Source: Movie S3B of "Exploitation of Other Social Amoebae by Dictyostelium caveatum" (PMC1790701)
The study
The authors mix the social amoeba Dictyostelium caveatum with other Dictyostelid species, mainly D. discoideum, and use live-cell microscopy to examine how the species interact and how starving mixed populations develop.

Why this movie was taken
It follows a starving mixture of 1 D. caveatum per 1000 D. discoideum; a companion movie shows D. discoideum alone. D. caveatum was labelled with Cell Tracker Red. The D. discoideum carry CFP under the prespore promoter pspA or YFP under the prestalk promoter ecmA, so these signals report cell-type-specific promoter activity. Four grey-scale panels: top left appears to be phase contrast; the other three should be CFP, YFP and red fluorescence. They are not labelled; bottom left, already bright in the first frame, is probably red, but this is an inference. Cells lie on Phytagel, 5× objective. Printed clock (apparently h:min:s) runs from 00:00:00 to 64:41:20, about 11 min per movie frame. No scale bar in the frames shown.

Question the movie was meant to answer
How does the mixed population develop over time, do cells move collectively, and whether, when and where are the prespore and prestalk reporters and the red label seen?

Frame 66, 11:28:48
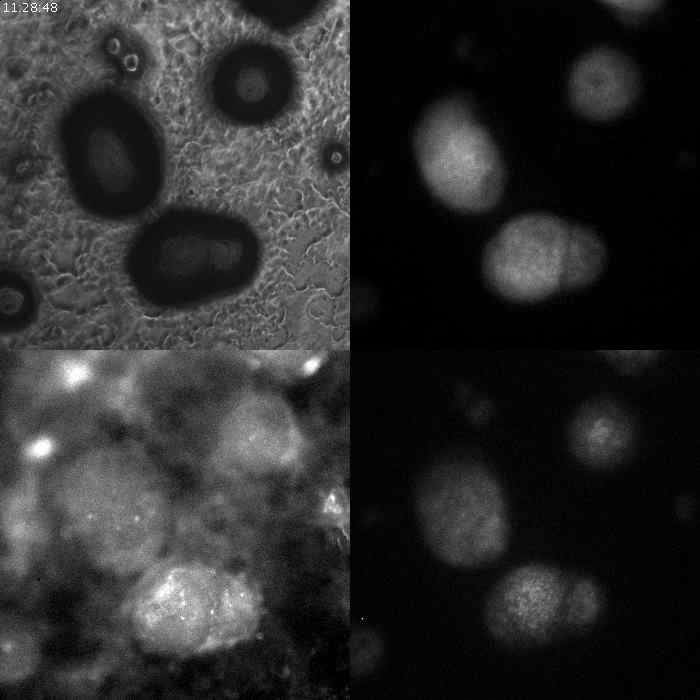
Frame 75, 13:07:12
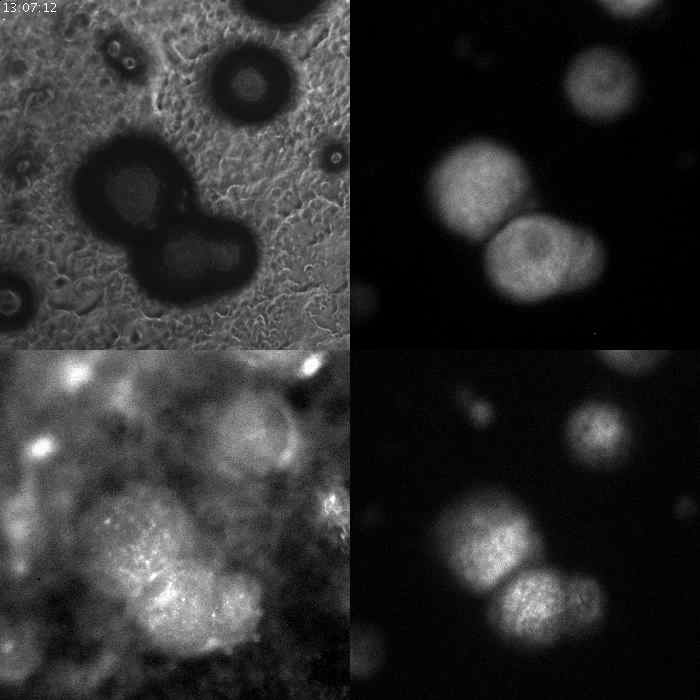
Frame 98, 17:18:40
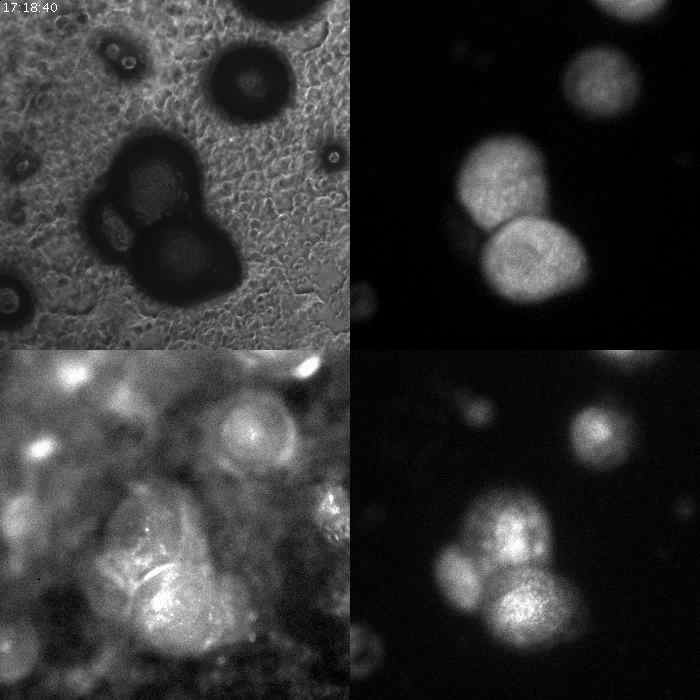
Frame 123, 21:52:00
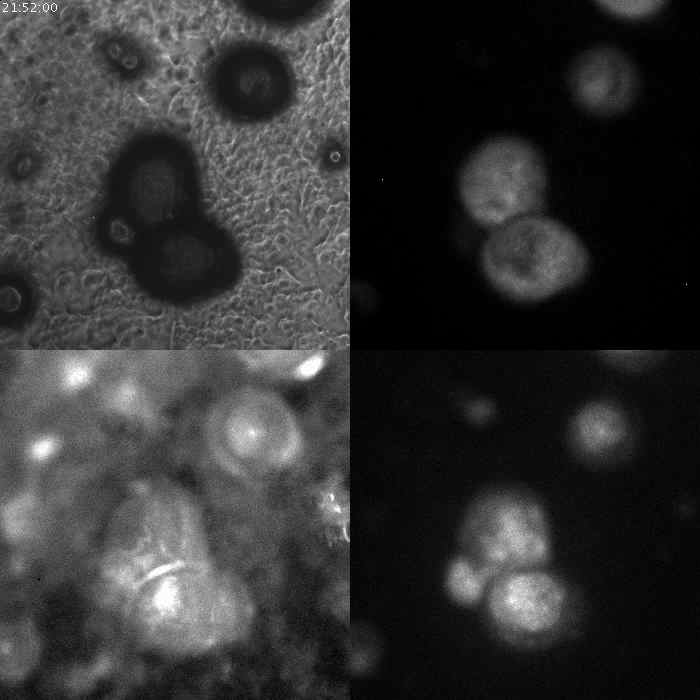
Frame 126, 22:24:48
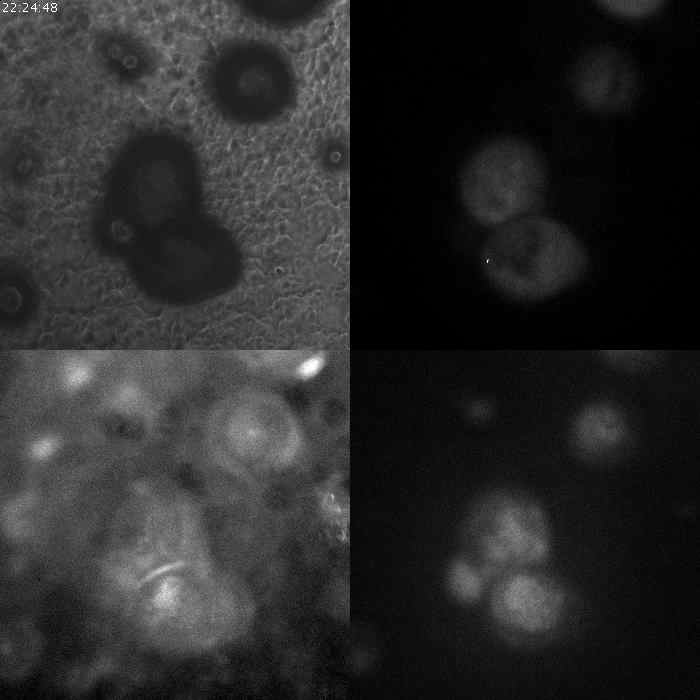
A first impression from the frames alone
Morphogenesis is uncoupled from cell-type gene activation: mounds differentiate nearly on time, then stay tipless for about a day. Seen: pspA-CFP rises from about 06:55 and ecmA-YFP is clear by 11:28. No mound forms a tip, elongates into a slug or rises until about 34 h. The companion movie of D. discoideum alone shows fingers by about 11:00 and slugs by 15:18. Established: in D. discoideum, sorted prestalk cells normally form the tip that organises the slug. Inference: very few predators stop morphogenesis of a whole mound well before most reporter signal is lost, so arrest may not simply be loss of cells. The predators could block tip organisation or cAMP signalling, through a secreted factor or by disturbing the interior.

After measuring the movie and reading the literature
Predator freezes prey mounds after cell types appear
When a few predatory amoebae are mixed with a thousandfold excess of another social amoeba, the prey still gather and switch on their two main cell-type genes, but no mound followed here formed the tip that would shape a fruiting body; the original paper already reports this and traces it to a small secreted molecule.

What cannot be tested here comes first: no movie separates a secreted factor from contact, and rotation is too fast for one frame every 11 minutes. The cause rests on the paper's other assays.

The observation itself is real. With one D. caveatum per thousand D. discoideum, the prey aggregate and 3 of 3 large mounds light both reporters, prespore from 06:44 and prestalk from 08:12; the authors' caption 'differentiation starts' sits at 06:44. None of the 3 forms a tip or slug before they break into small balls at about 34.5 h. In the second mixture movie 0 of 4 mounds tip. A contrast dip near 23 h affects every channel and recovers.

Both controls differ. D. discoideum alone lights its reporters at 05:56 and 07:42 and makes fingers by 10:37-11:09. Some control mounds are slow: about 3 of 7 are still round at 12:11, but none by 18 h. The other control has none still round at 13:41. The mixture mounds also formed a few hours later, which explains hours of delay but not a day.

Prey are not mostly gone when arrest begins: pooled fluorescence of 4 mounds is 1.03 of its 09:39 value at 12 h and 0.89 at 16 h. This is an upper limit, since eaten GFP can persist, and a 16 h section already shows many predators.

The interpretation is the paper's own. Its abstract says both markers are unaffected while coordinated movement and tips stop; its discussion speaks of uncoupling differentiation from morphogenesis. Figure 3 shows it. The membrane test proposed by the first reader was done: arrest without contact, activity below about 1 kDa, and about three quarters of aggregates resuming in buffer. Those assays used far more predators than 1 in 1000, and dialysate alone only delayed development. Mutants such as dhkD and adgf show related tipless mounds with cell-type genes on.

One leftover is weak. In 1 of 3 arrested mounds prestalk and prespore signals separate (correlation +0.50 to -0.71); the other two end positive. One prestalk-rich satellite is also seen. But the red channel follows YFP in all 3 mounds, so bleed-through or a predator-rich core is not excluded, and Figure 3B already shows a trace in one mound. I make no general sorting claim. The finding scores low: correct, well supported, and already published with a stronger test.

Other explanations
1. Prey eaten before tips could form: 0.06 as main cause. Against: pooled GFP of 4 mounds about 1.0 at 12-14 h, 0.89 at 16 h; reversible no-contact arrest. For: engulfed GFP can outlast the cell, so this is an upper limit; Fig 1B shows many predators in one 16 h section.
2. Disturbance by predators inside the mound: 0.06 as main cause, larger as a contributor. Against: contact is not required. For: red signal is in and around mounds; at 1:100 the authors themselves invoke damage.
3. Culture, density or illumination slows all mounds: 0.02. Against: both controls make slugs. For: about 3 of 7 control mounds still round at 12:11, and S3B mounds formed some hours later; this explains hours, not a day.
4. Movie artefact: below 0.01. Reporters keep changing and mounds merge; the dip recovers.
Late brightness may be protein carry-over rather than continuing expression; this does not affect onset.

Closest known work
PMC1790701 (opened; the source): same finding, movie and interpretation, plus mechanism tests. Nothing of the main claim is left as new.
PMC3783435 (opened at passages; dhkD mutant): nearest other paper. Prestalk and prespore differentiation on normal time, aberrant structures with hardly any tips, no proper patterning. Differs: genetic cause, mobile mounds, prestalk cells scattered.
PMC12711200 (opened at passages; adgf mutants): tipless mounds to 30 h, mimicked by an adenosine deaminase inhibitor and by mutant conditioned medium; ecmA raised, pspA reduced. Differs: mounds rotate, no predator.
PMC9623536 (listing only, not opened): ATP-rich cells move to the mound's central tip region in normal development.
Left beyond the source text: only a possible partial sorting in 1 of 3 arrested mounds, with a trace in Fig 3B.

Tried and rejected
Rotation: cannot be tracked at 656 s per frame, so its absence is the authors' statement, not tested here. Texture persistence over about 10 min: control GFP mounds 0.3-0.8 at 6.5-8 h; S2B 0.70-0.85 at 08:48 and 0.85-0.96 at 14:44; confounded by brightness and size. In the main movie YFP persistence rises from about 0.1-0.5 to 0.6-0.9 by 19 h, so movement inside mounds outlasted the start of arrest. Core/rim brightness alone rejected as a sorting measure (a dome is thicker in the middle). CFP-YFP correlation in 3 control mounds at 8.5-11 h was mostly positive (16 of 18 readings; two slightly negative, -0.06 and -0.08, in one small mound), so a negative value is not the usual state of a mound, but controls tip and leave, leaving no age-matched control. A general sorting claim was rejected (1 of 3 mounds). CFP '50% down' near 22 h rejected (contrast dip). 'Similar reporter levels' not confirmed at peak (control CFP clips).

